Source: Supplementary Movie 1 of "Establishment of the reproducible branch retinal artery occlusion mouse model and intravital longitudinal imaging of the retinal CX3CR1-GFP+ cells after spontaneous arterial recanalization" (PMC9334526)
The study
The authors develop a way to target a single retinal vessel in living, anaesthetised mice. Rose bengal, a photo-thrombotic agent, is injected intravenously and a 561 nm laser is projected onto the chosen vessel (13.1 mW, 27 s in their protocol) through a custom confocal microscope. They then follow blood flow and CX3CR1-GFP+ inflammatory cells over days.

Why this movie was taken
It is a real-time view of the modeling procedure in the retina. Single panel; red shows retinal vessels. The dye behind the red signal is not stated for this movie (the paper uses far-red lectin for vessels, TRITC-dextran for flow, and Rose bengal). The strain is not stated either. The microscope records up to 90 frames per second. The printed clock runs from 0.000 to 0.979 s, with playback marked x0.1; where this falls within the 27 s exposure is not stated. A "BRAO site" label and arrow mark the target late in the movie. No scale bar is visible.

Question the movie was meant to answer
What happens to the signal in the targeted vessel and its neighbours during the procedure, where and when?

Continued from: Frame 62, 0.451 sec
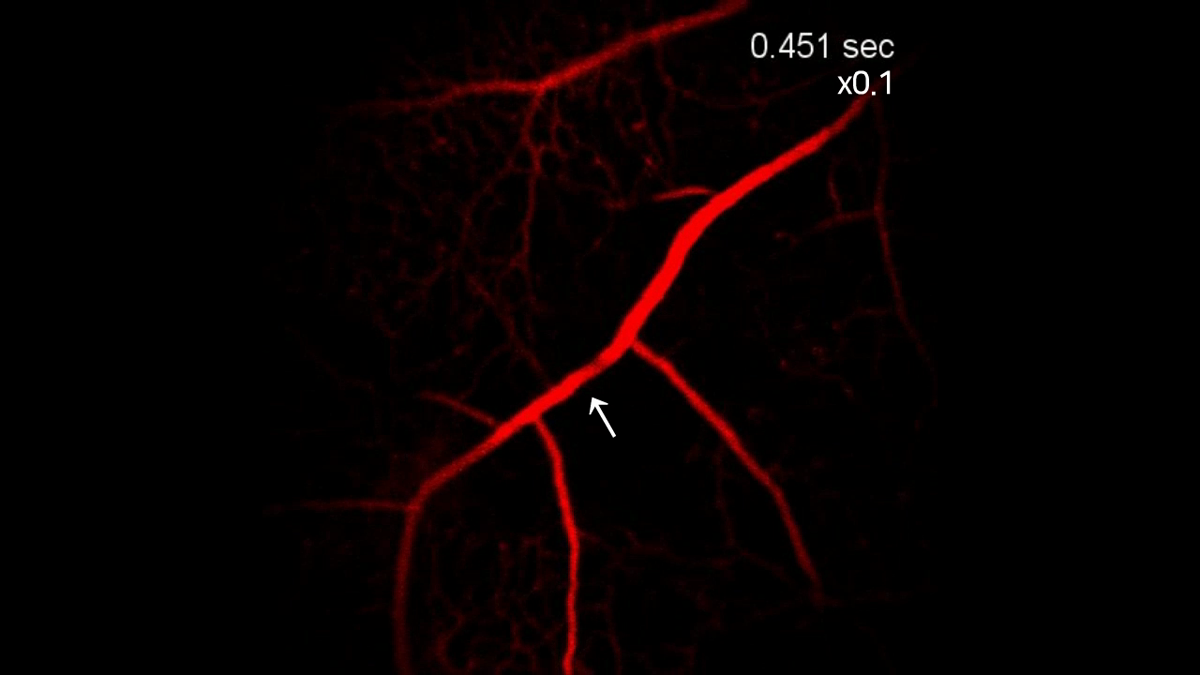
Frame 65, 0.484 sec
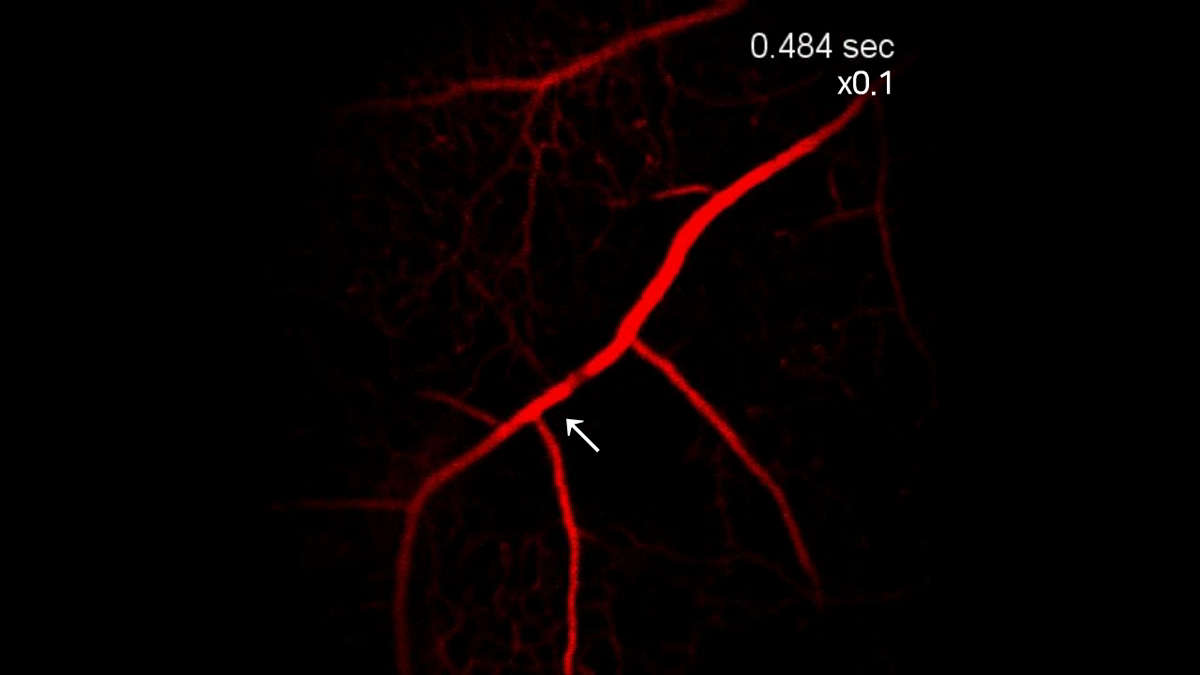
The targeted artery now loses about half its dye signal across the whole lumen over a stretch roughly one vessel width long, deeper and sharper than before. From 0.451 to 0.484 s the gap deepens and moves outward along the trunk by one to one and a half vessel widths, while the stretch it leaves behind fills again. The trunk beyond it and the descending branch keep their signal, but dyed plasma already there could persist briefly without inflow, so this proves neither flow nor occlusion.

Constriction is unlikely, although the residual signal looks narrower: arteriolar smooth muscle generally takes seconds to narrow a vessel, and the narrowing would not travel. A body about as wide as the lumen, probably a platelet aggregate, carried slowly along by the blood behind it fits best. It displaces dyed plasma, and fresh plasma follows. A steered beam suppressing dye signal as it passes remains possible. The arrow now points slightly ahead of the gap, so it anticipates where the body is going.

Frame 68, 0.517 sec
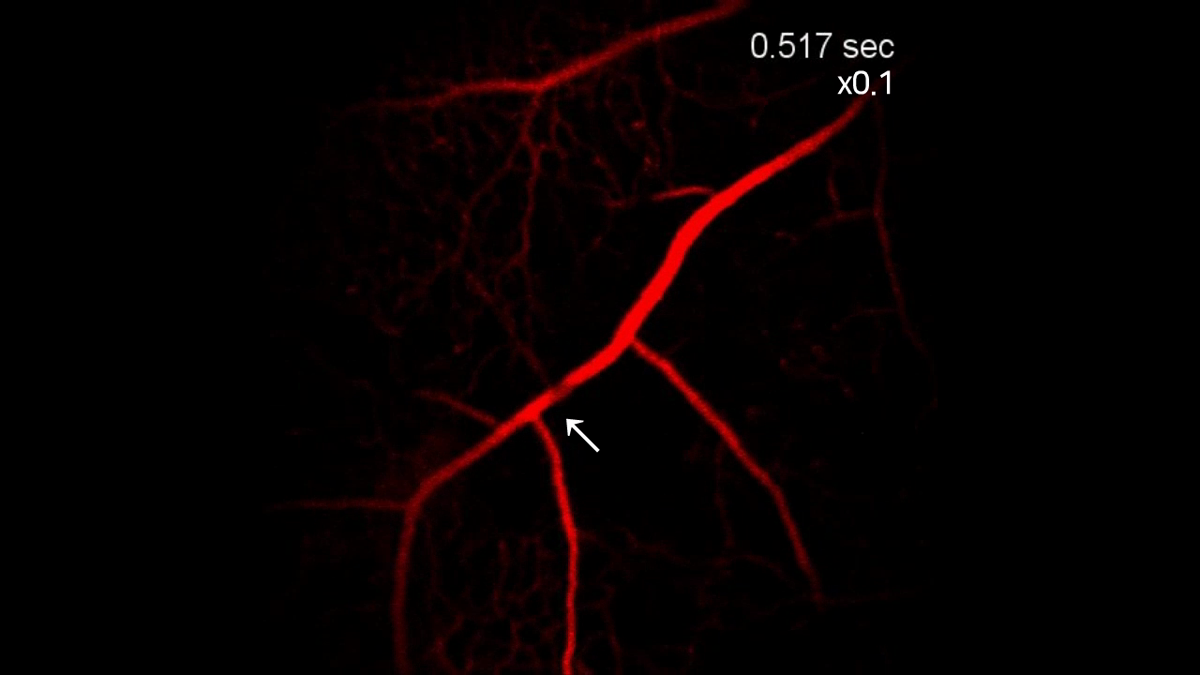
The targeted artery still carries one short gap in dye signal, and that gap keeps travelling outward. It moves about one and a half vessel widths along the trunk in 33 ms, toward the origin of the descending branch, and now lies about where the arrow points. The branch points barely shift, so this is movement along the vessel, not retinal displacement. Signal returns behind the gap at nearly full calibre, which rules out a fixed, wall-attached clot or a constriction at this site.

If the trunk is about 26 µm wide (a guess), the gap moves at a little over 1 mm/s, well below the 10 mm/s or more measured in large mouse retinal arteries (PMC6516827). A parcel of bleached plasma could travel like this only if flow were slow, and shear should stretch it, yet the gap stays compact with no clear dim tail. A solid aggregate that nearly fills the lumen and drags on the wall fits better. A moving laser spot suppressing signal is the remaining alternative. The descending branch stays filled, with no visible leak or occlusion.

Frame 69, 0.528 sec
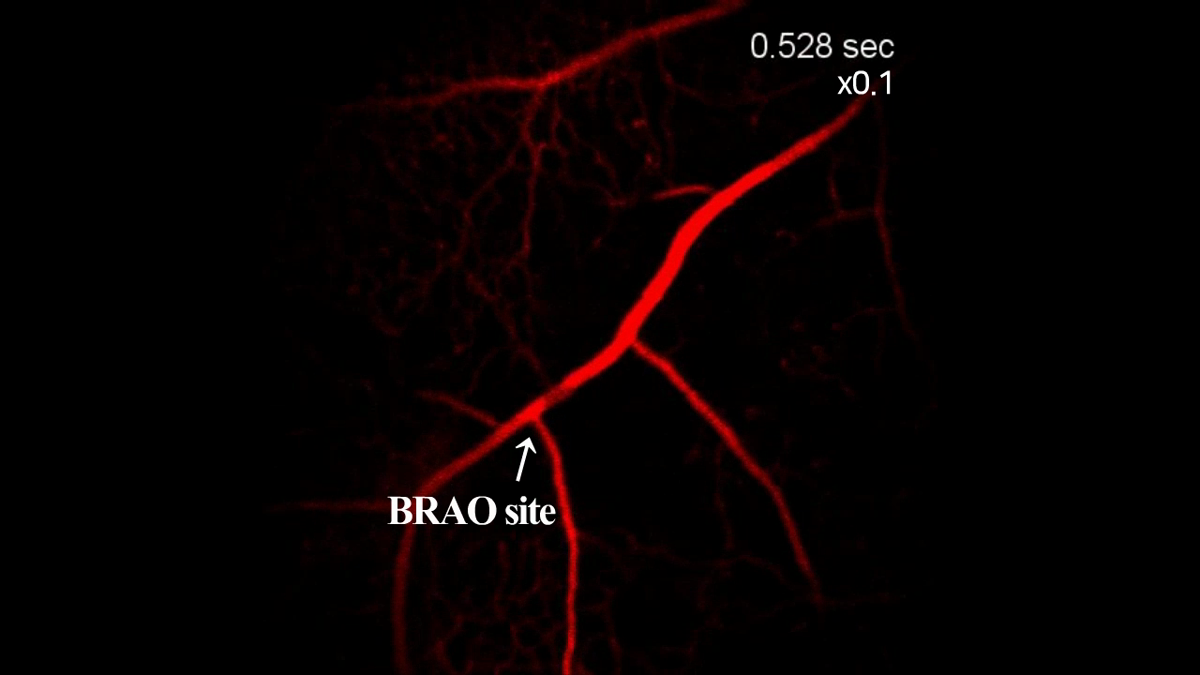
The gap in the targeted artery's dye signal advances another half vessel width in 11 ms, keeping its steady slow pace toward the origin of the descending branch. It looks slightly longer, but one frame is too little to say whether the body is stretching. The branch points hardly shift, so retinal movement does not explain the advance.

The authors now label that junction the BRAO site, and the gap lies just upstream of it. If the gap is a travelling aggregate, the label marks where it is about to lodge rather than where it formed; if it is a beam, the label marks the intended target. The label itself does not show that a clot has formed.

About half the signal still bridges the gap, which could be dyed plasma slipping past the body or signal from above and below it. The trunk beyond and the descending branch stay filled at similar calibre. Nothing here shows occlusion yet.

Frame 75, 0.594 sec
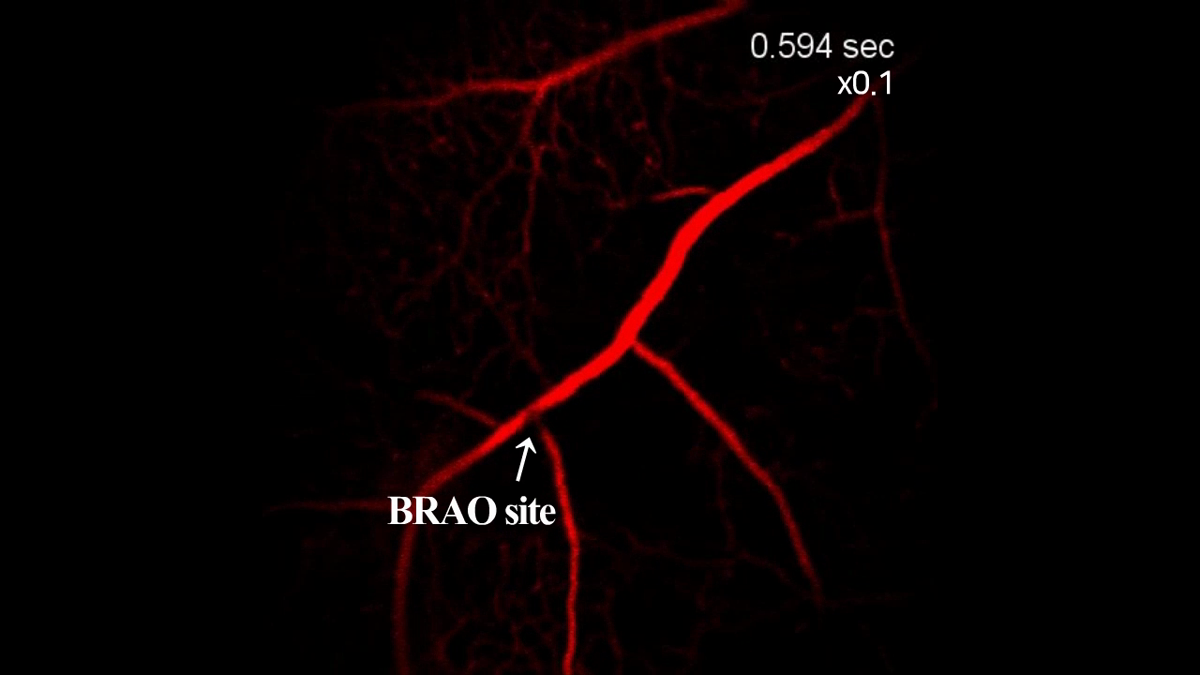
The travelling body reaches the BRAO junction and lodges there. The gap crosses the last stretch of trunk by about 0.561 s, then holds its place through 0.594 s and now covers the mouth of the descending branch. The trunk behind it regains signal at nearly full calibre, so nothing is left along the route. Both outlets are narrower than the trunk that delivers the body, so a platelet aggregate would be expected to jam at this fork. A steered beam stopping on its target would look similar.

The descending branch now responds. Its mouth has lost about half its signal, and the whole visible length beyond begins to fade, to about 85% of its earlier level at 0.594 s. The trunk just past the fork does not fade; it brightens for a moment, as it did at earlier pulse-like steps, probably through focus. Selective fading of one outlet suggests that fresh dyed plasma is no longer entering it normally. If a beam were simply bleaching plasma at the fork, the distal trunk should dim as well. Dye in both outlets means complete occlusion is not shown.

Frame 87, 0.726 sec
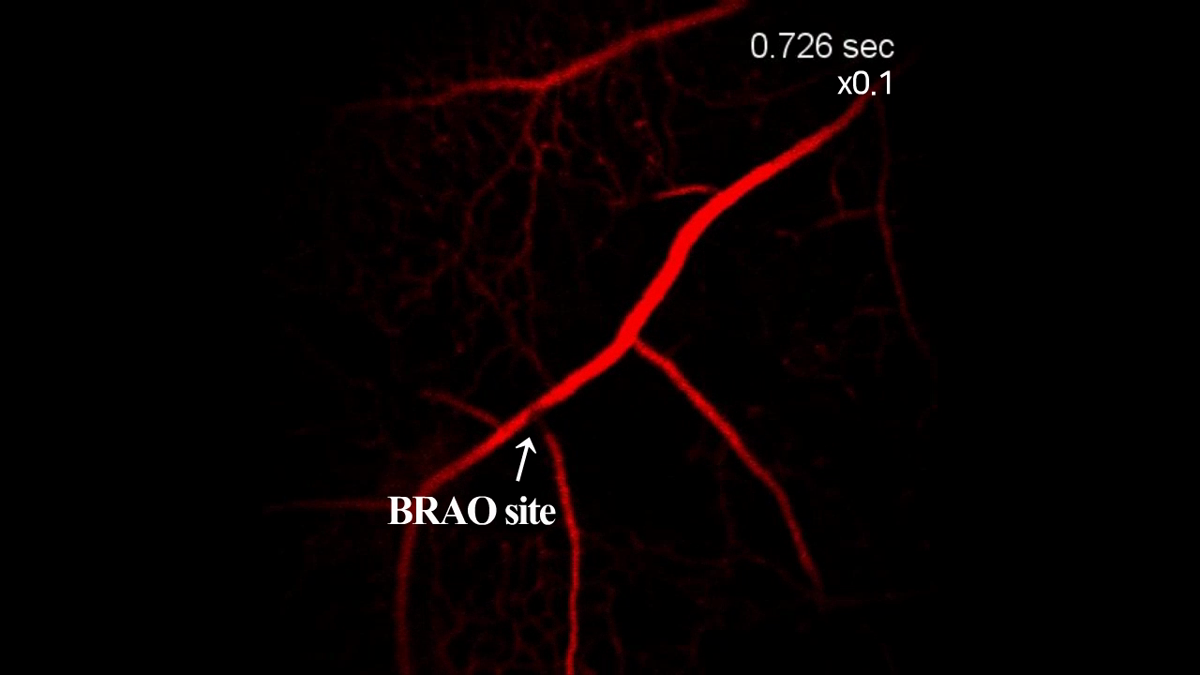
The descending branch keeps losing dye signal while the gap stays lodged at its origin. Over these 132 ms the branch fades along its whole visible length, from about 85% to about 75% of its level before the gap arrived. The mouth falls further, to under a third. The trunk upstream, the long side branch and the trunk past the fork hold their signal, so neither focus nor general bleaching explains the fading.

This points to impaired inflow: a platelet aggregate jammed at the fork would keep fresh dyed plasma out of the branch while the trunk continues to carry blood past it. The slowness supports this. At normal arterial speed the branch would refill within a few hundredths of a second, so bleached plasma carried by brisk flow should dim it almost at once and then level off. Why the trapped plasma dims is less clear: slow replacement by dye-poor plasma, bleaching of stagnant dye by the scanning beam, or partial emptying could all contribute.

The branch still carries most of its signal, so a trickle of inflow cannot be excluded. Capillaries near the neighbouring vessel become intermittently clearer, probably through focus rather than rerouted flow.

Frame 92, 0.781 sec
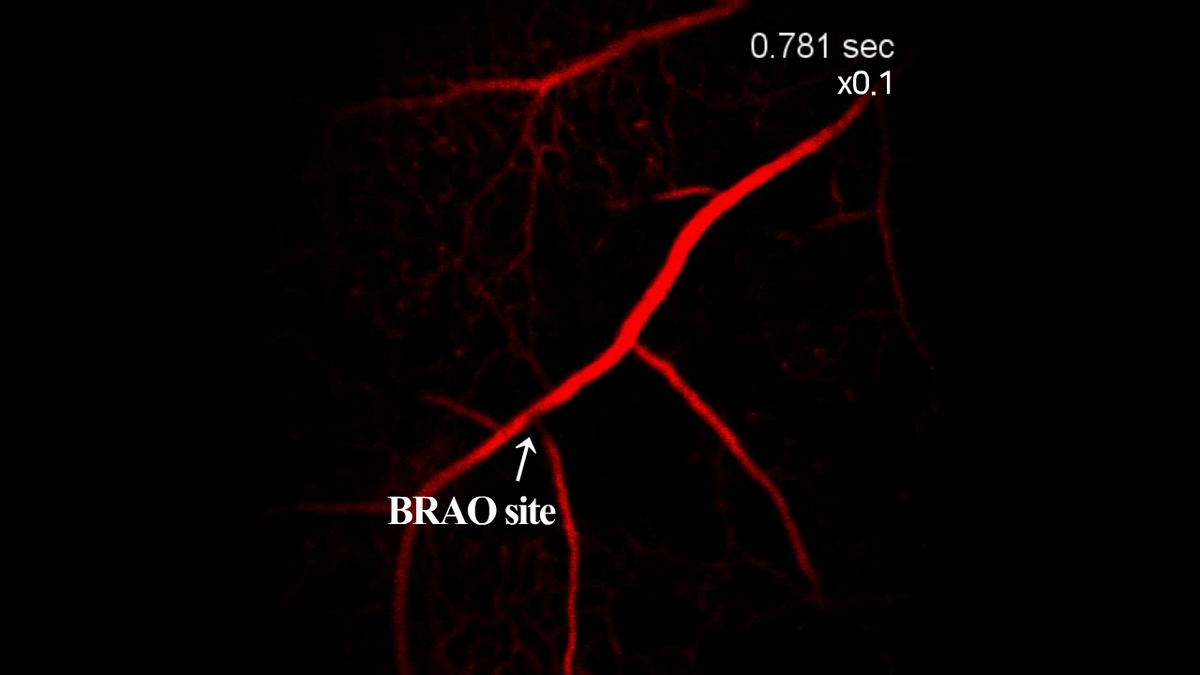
The descending branch continues to lose dye signal slowly, to about 72% of its earlier level by 0.781 s, and its mouth is now down to about a quarter. The gap itself is steady: it still removes about half the trunk's signal at the BRAO junction, about 0.22 s after it lodged, and varies only from frame to frame. The blockage is therefore neither visibly growing nor clearing, while the branch it serves keeps fading. That combination fits a lodged aggregate holding back inflow better than local suppression at the mouth alone.

Dye still bridges the trunk past the body, and the trunk beyond the fork stays filled, so blood is probably still passing along the main artery. The branch points and the bends of the side branches shift slightly without narrowing, probably from pulse or breathing. These shifts are too small to show whether the gap moves with the vessel wall. The neighbouring vessel's branch point becomes a little clearer, most simply through focus. Endothelial injury would be invisible to this dye.

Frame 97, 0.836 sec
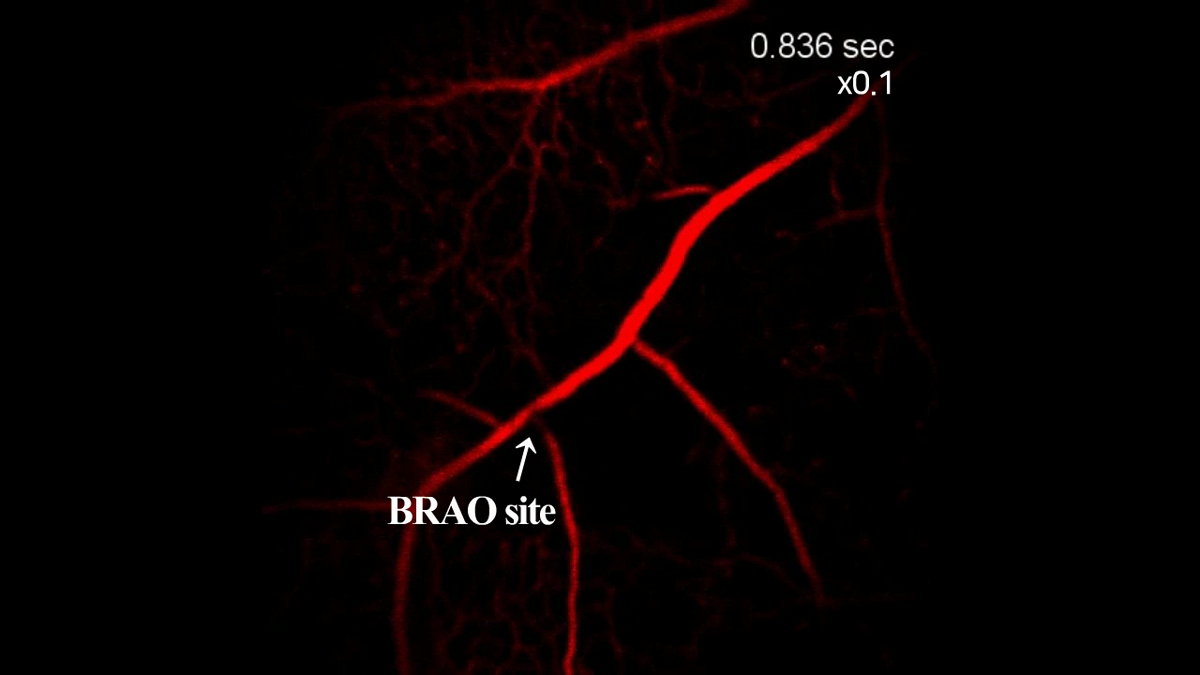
The targeted trunk stays open in appearance, but its descending branch is fading: by 0.836 s the branch carries about 70% of the dye signal it had before the gap arrived, over its whole visible length. Its mouth remains at about a quarter. The fading is slower now than in the first tenth of a second after lodging. The gap at the BRAO junction keeps about the same depth within its usual flicker, so it gives no evidence of a growing platelet plug. The distal trunk stays filled.

The gap has now held at the junction for roughly 0.28 s. A clot grown in place would need seconds or longer, so a body that formed upstream and lodged here explains the sudden onset better. How long Rose bengal had been excited before the clip began is not stated.

The junction and nearby side branches shift slightly without changing calibre, probably with pulse or breathing. Scattered capillary changes again fit movement through focus rather than rerouted flow.

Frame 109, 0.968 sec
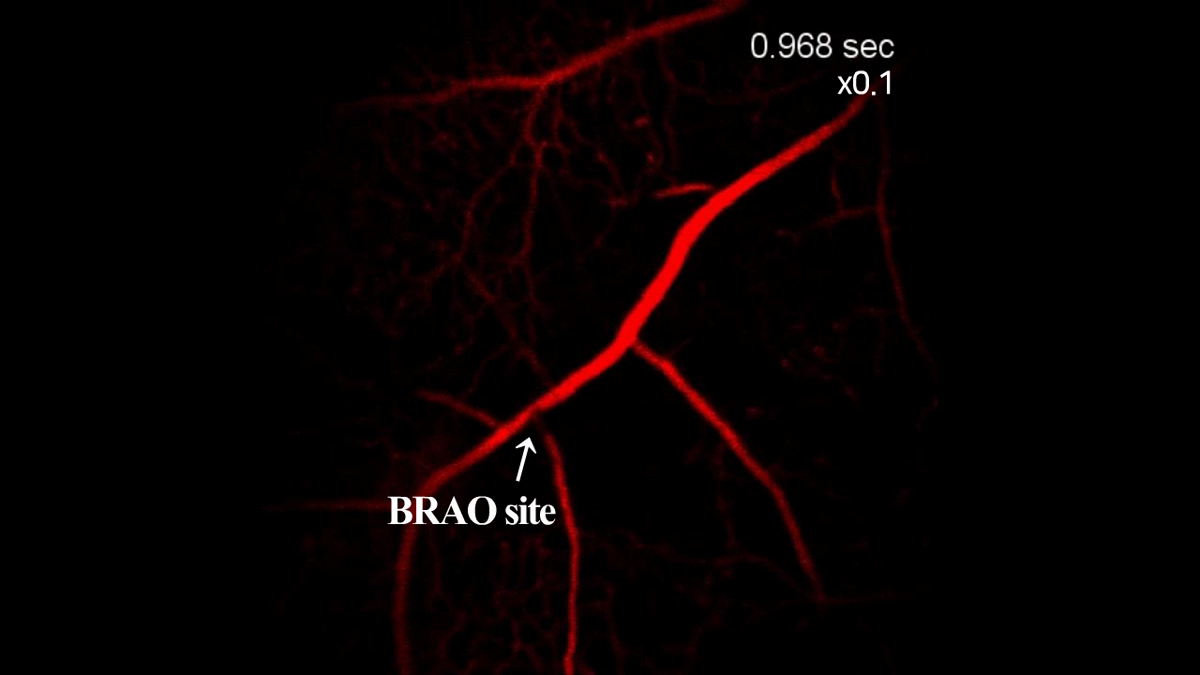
The descending branch fades further through 0.968 s, to about two thirds of its earlier dye signal along its visible length, most strongly near its mouth. The gap at the BRAO junction has stayed in place for about 0.4 s and still removes about half the trunk's signal, flickering without steady deepening. The trunk past the fork remains filled at similar calibre. No leak is visible.

The contrast between the two outlets is informative. A beam bleaching plasma at the fork would dim both, yet only the branch whose mouth is covered declines, and it does so over tenths of a second rather than at once. Reduced inflow behind a lodged aggregate is therefore the best explanation, with dye lost or bleached faster than it is replaced. The branch's width hardly changes, so constriction is not the main cause. Complete occlusion is not proven, since dye remains.

Small vessel shifts and clearer capillaries near the junction fit tissue movement through focus. Capillaries near the branch have not clearly dimmed, so loss of supply to its territory is not visible yet. Flow imaging would be needed to confirm that.

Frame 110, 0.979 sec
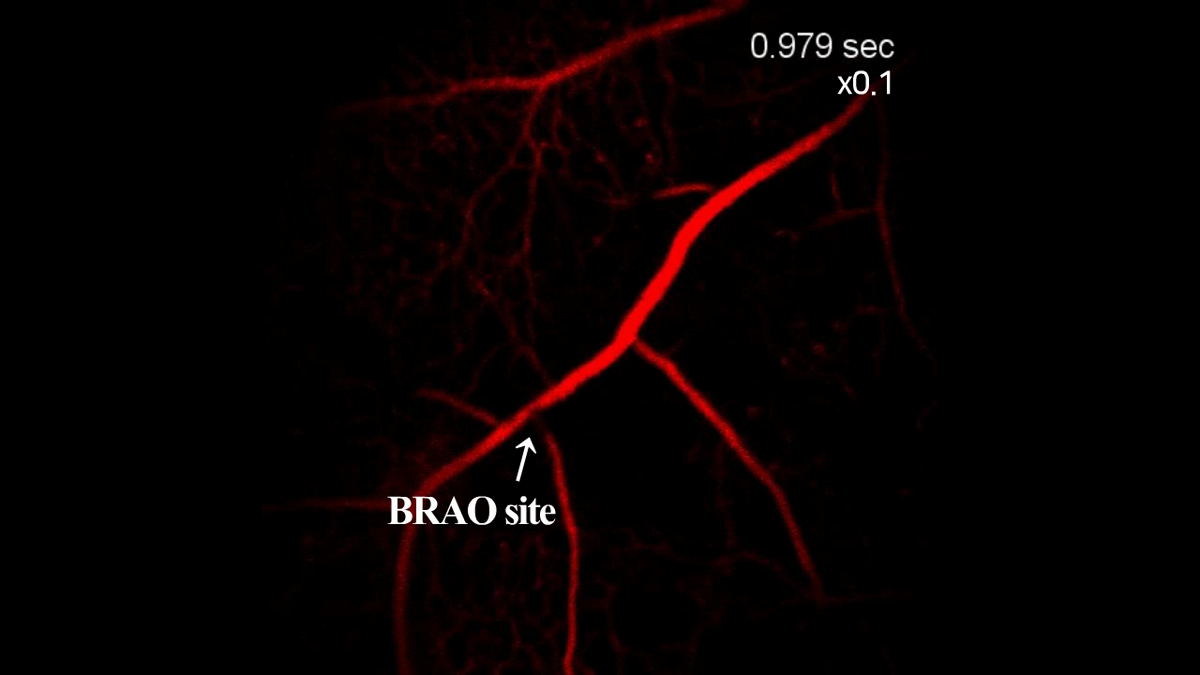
The targeted artery does not visibly change in this last 11 ms. Dye signal is still about halved at the BRAO junction, the mouth of the descending branch is at about a quarter, and the rest of the branch stays faded to about two thirds. The trunk on both sides stays filled at the same calibre.

A faint haze beside the bend of the distal trunk is little changed. Because capillaries elsewhere also vary, this is more simply out-of-focus tissue than dye leaking from injured endothelium.

The movie therefore ends with an open trunk and one failing branch. The dark body travelled to this fork, stayed there, and the branch it covers then lost signal selectively. A platelet aggregate that came loose upstream and lodged here is the best explanation, but neither platelets nor flow were imaged, so neither its composition nor complete occlusion has been shown.

